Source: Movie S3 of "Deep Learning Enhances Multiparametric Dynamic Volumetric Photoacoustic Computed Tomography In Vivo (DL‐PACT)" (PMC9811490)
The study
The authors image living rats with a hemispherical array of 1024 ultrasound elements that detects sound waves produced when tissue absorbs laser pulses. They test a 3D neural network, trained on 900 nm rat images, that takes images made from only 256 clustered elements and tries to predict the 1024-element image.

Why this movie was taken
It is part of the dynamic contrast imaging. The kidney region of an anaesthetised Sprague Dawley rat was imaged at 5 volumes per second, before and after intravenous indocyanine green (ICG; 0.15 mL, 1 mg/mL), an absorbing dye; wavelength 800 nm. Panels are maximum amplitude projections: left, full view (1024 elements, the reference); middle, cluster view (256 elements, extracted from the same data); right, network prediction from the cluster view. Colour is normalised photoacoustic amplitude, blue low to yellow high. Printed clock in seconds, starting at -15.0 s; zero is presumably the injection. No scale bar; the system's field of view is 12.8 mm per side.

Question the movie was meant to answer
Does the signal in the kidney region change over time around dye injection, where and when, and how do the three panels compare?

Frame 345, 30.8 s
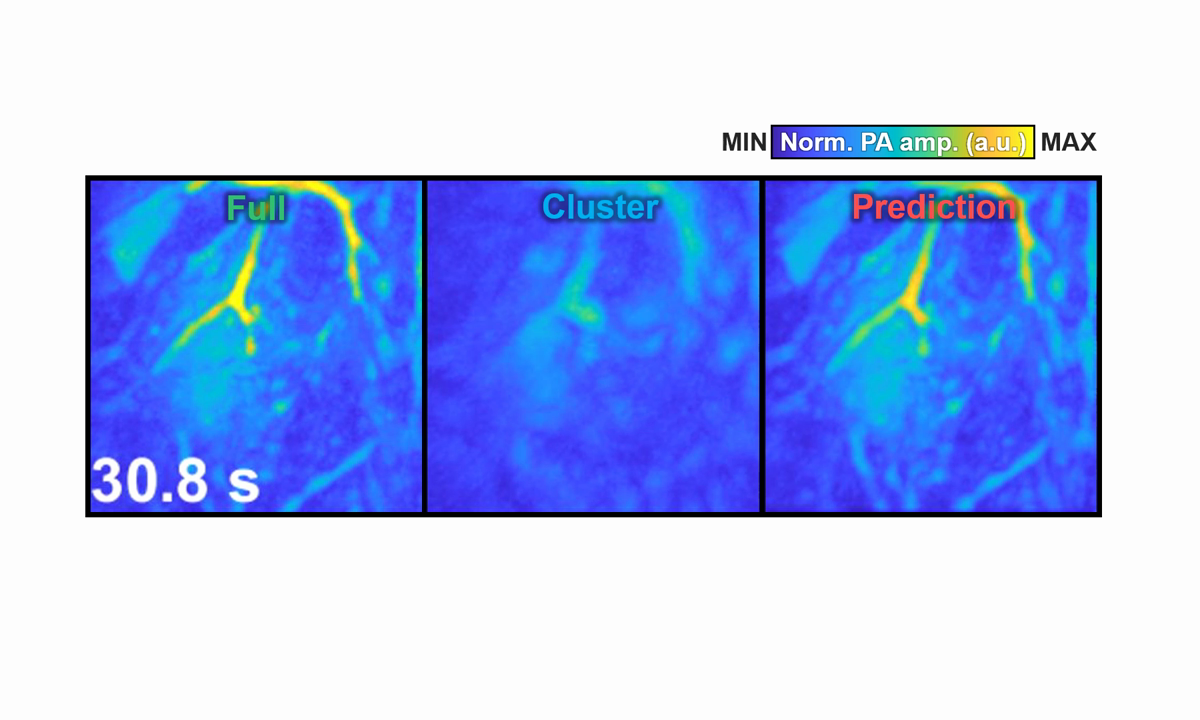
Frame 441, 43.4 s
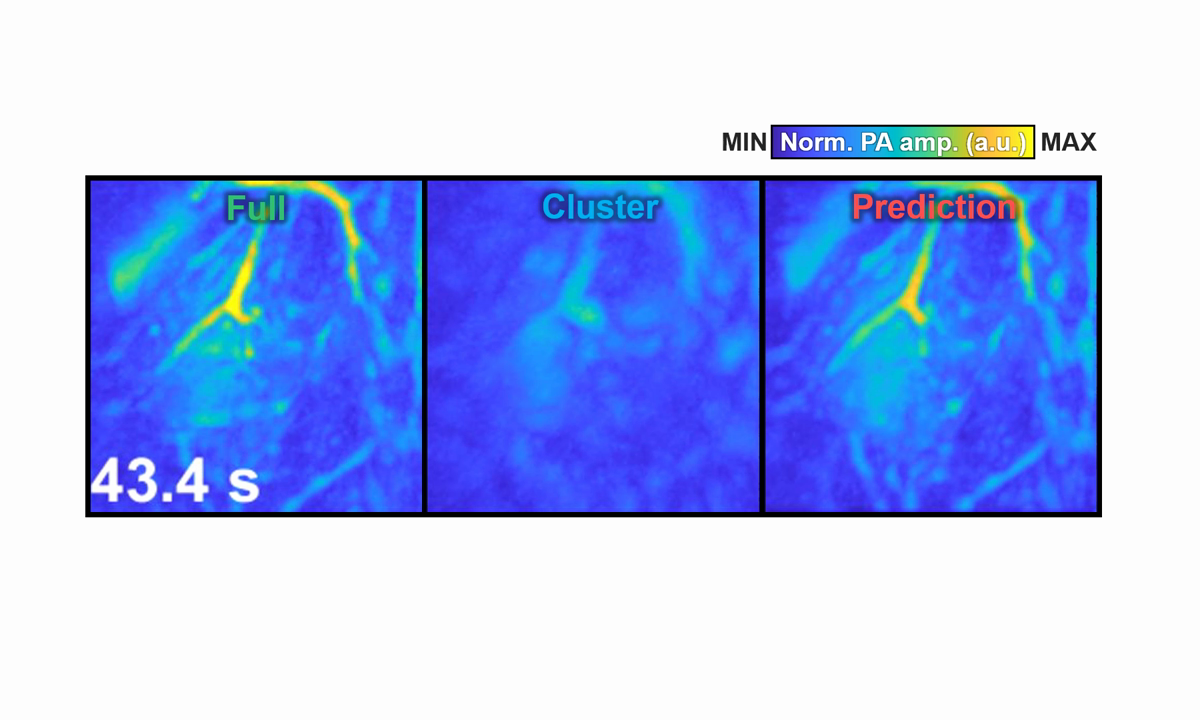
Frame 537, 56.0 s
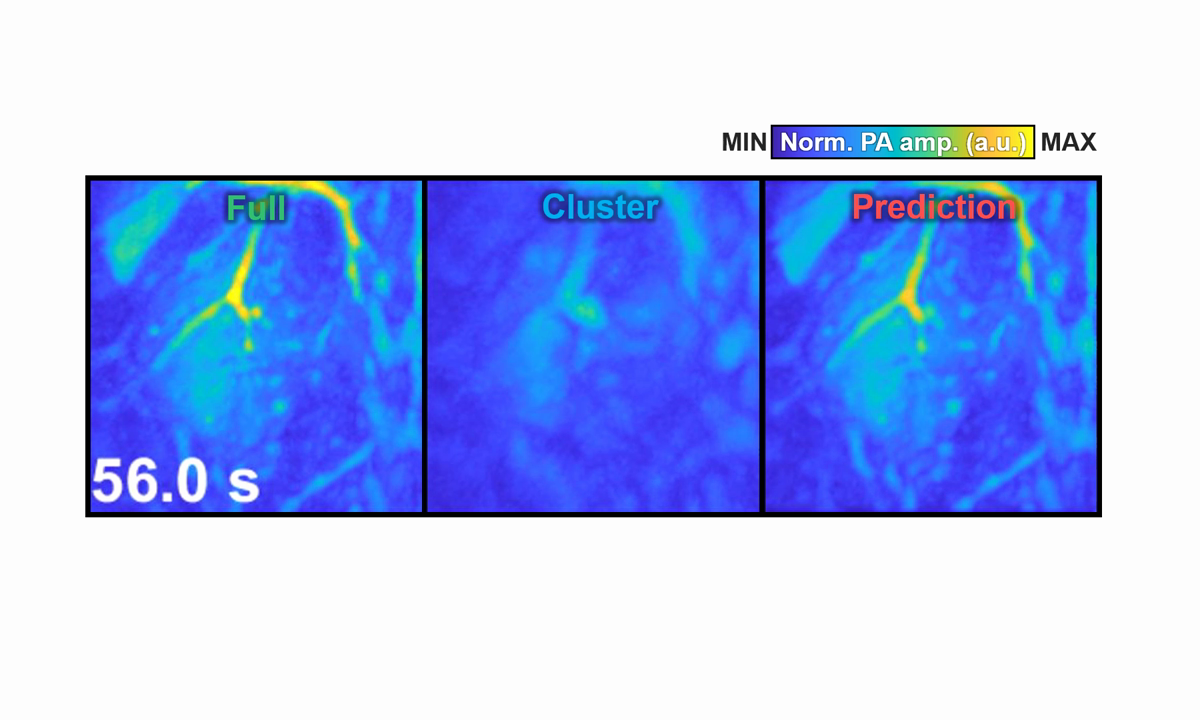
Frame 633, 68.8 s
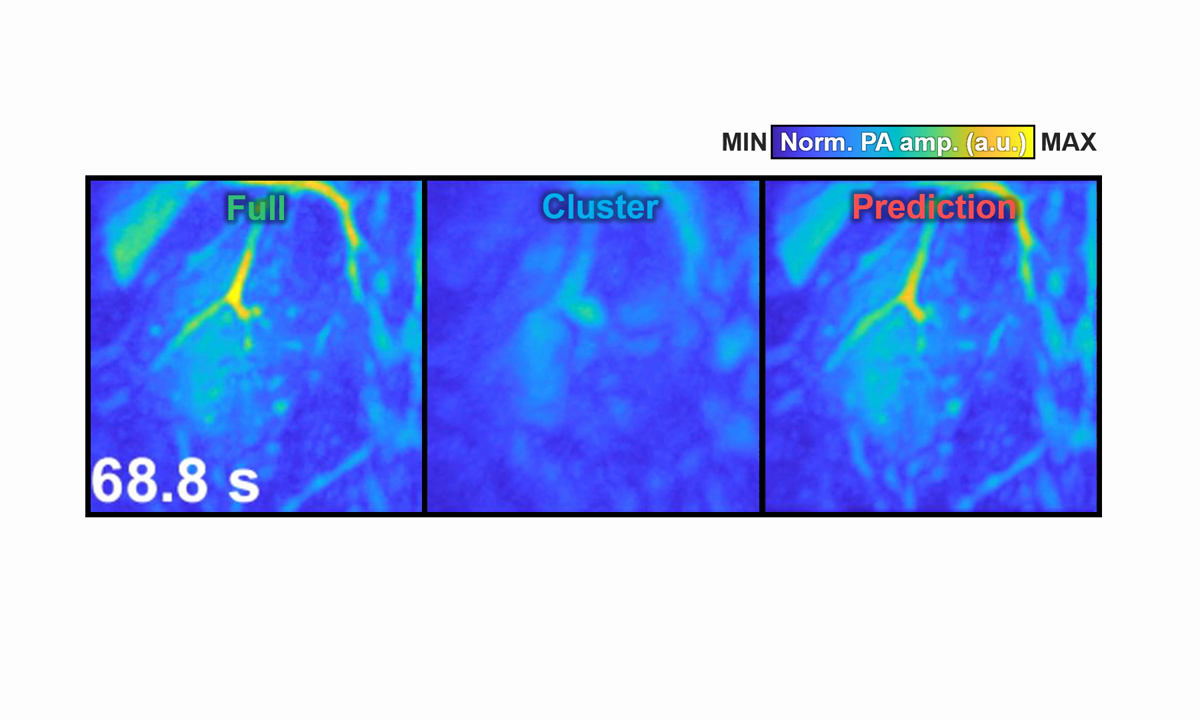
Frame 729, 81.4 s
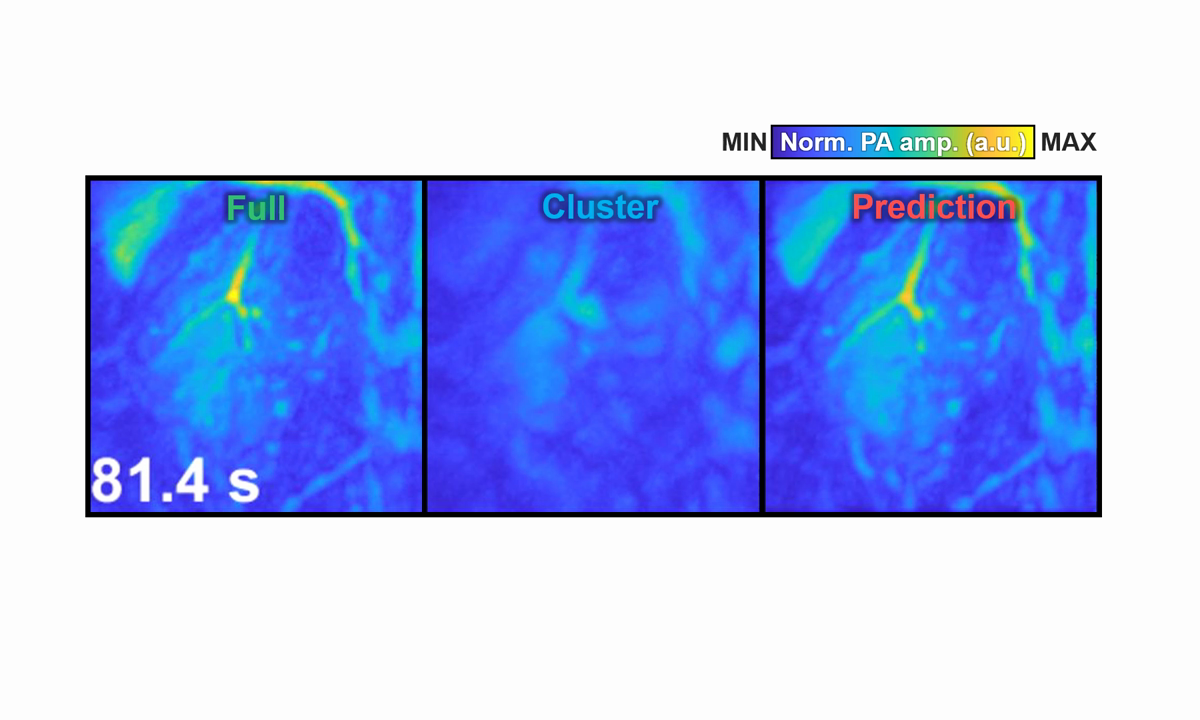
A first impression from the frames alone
The liver keeps gaining signal while the blood vessels lose it. Seen: the liver lobe is faint at 13.8 s, a clear wedge by 28 s and the strongest non-vessel tissue by 68 to 85 s, while the upper vessel falls from the top of the scale and the oblique vessel weakens. The kidney stays nearly level. The trend continues after the 55.4 s shift. Established: hepatocytes remove plasma-bound ICG and the kidney hardly does. Inference: signal from dye in sinusoidal blood alone should fall with the vessels, so the opposite trend favours retention in hepatocytes. A relative uptake curve might therefore be readable from a single-wavelength movie.

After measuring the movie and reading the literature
Rat liver brightens as vessel dye signal fades
After a dye injection one rat's liver kept getting brighter while nearby blood vessels faded, as expected if the liver takes dye out of the blood, and the paper already plots both curves.

The tests that would prove uptake by liver cells (a blocker, a blood-pool dye, more wavelengths) are absent, and one I could run did not discriminate. What follows concerns one liver lobe in one rat after one injection.

Indocyanine green binds plasma proteins and is removed by the liver (established; stated in PMC3266258). A movie holding both liver and vessels should show the liver gaining signal as vessels lose it. It does. With colours converted to amplitude and one breathing phase kept, between 26-34 and 76-86 s the liver core rose from 0.432 to 0.580, the upper vessel fell from 0.745 to 0.604, the oblique vessel from 0.267 to 0.247, and the kidney from 0.383 to 0.366. All 4 of 4 vessel boxes fell. Liver slope was +0.033 per 10 s on each side of the 55 s posture shift, with bootstrap intervals above zero. Vessel slopes were negative but flatter later.

Several results weaken this. The opposite breathing phase agrees in sign, but its intervals are wide. The shift itself moves the liver trace, and the lobe drifts, so motion contributes. Neither enlargement of the wedge nor saturation explains the gain.

Blood level alone explains 7% of the liver variance over 5-86 s. Adding accumulated vessel signal gives 90%, but a straight line in time gives 85%, and from 26 s the two tie. The liver therefore does not simply follow the blood, and retention is the best reading because of known physiology, not because the fit singles it out. Slow filling remains possible. In the other kidney recording the kidney also creeps up as the vessel falls (Fig. S14b; Movie S4), so opposite trends alone do not prove cell uptake. Neither other movie opened could repeat the finding: S4 has no labelled liver and S2 no time course.

The paper already plots it. Fig. 3c shows the vessel peaking and falling, the kidney nearly level and the liver rising to 145 s. Fig. S13 repeats the liver, though neither of its two vessels falls steadily to the end; Fig. S11 shows the liver bright for 20 min. Mouse optoacoustics at 800 nm followed the same uptake in 2012 (PMC3266258). One mouse study instead saw the liver peak within 30 s and decay (PMC5909364).

Verdict: real, expected, already in the source paper. The remaining detail is that the network's late liver gain is under half the reference; its lower level is visible in Fig. 3c.

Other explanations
1. Slow portal/sinusoidal filling without uptake: about 8%. For: liver onset lags the vessels, and a linear rise fits as well as retention from 26 s. Against: the rise continues at 76-86 s here and to about 145 s in Fig. 3c, long after vessels peak.
2. Motion or posture bringing more or brighter lobe into view: about 5% as main cause, but a real contributor (step at 55 s, centroid drift; the paper's liver curve also steps there). Against: the same gated slope within each segment and a gain in the tracked lobe.
3. Display scaling, saturation or laser drift: about 1%. One scale cannot move two regions of a frame in opposite directions; the liver is unsaturated.
4. Oxygenation change: about 1%. 800 nm is near the isosbestic point (established) and the change follows injection.
5. Network artefact: excluded for the full view, which is not network output.

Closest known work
PMC9811490 (source, opened): same data and curves; does not name the mechanism in what I read.
PMC3266258 (nearest other, opened): mice, 800 nm at 10 frames/s, ICG leaving the circulation and entering liver and gallbladder, single-wavelength liver curve with breathing rejection, then multispectral separation and cryosection check. Differs: mouse, 2D slice, vessels and liver imaged in separate mice. What is left as new: only vessel and liver together in one rat volume, which the source paper already plots.
PMC5909364 (opened): mice, 780 nm; all organs including liver peaked within about 30 s then decayed. This disagrees with the sustained gain here; dose, species and probe differ.
PMC12627095 (opened): photoacoustic tracing of another dye, A1094.
PMC8682902, PMC11862125: seen in searches, not opened.

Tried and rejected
Retention model as a specific test: rejected, since linear time fits as well from 26 s. Opposite breathing phase as independent confirmation: same sign, but intervals mostly include zero. Motion as sole cause, saturation, scaling: rejected. Movie S4 and Fig. S14b as a negative control: did not come out clean; after 27 s the first-injection vessel falls (0.737 to 0.667) while the predicted kidney rises (0.274 to 0.296) and cluster kidney rises slightly (0.233 to 0.243), so tissue up with vessel down is not by itself proof of cell uptake. In the second injection, the kidney is level (0.280 to 0.277) but the vessel does not fall by 41 s (0.941 throughout), so it cannot test this.

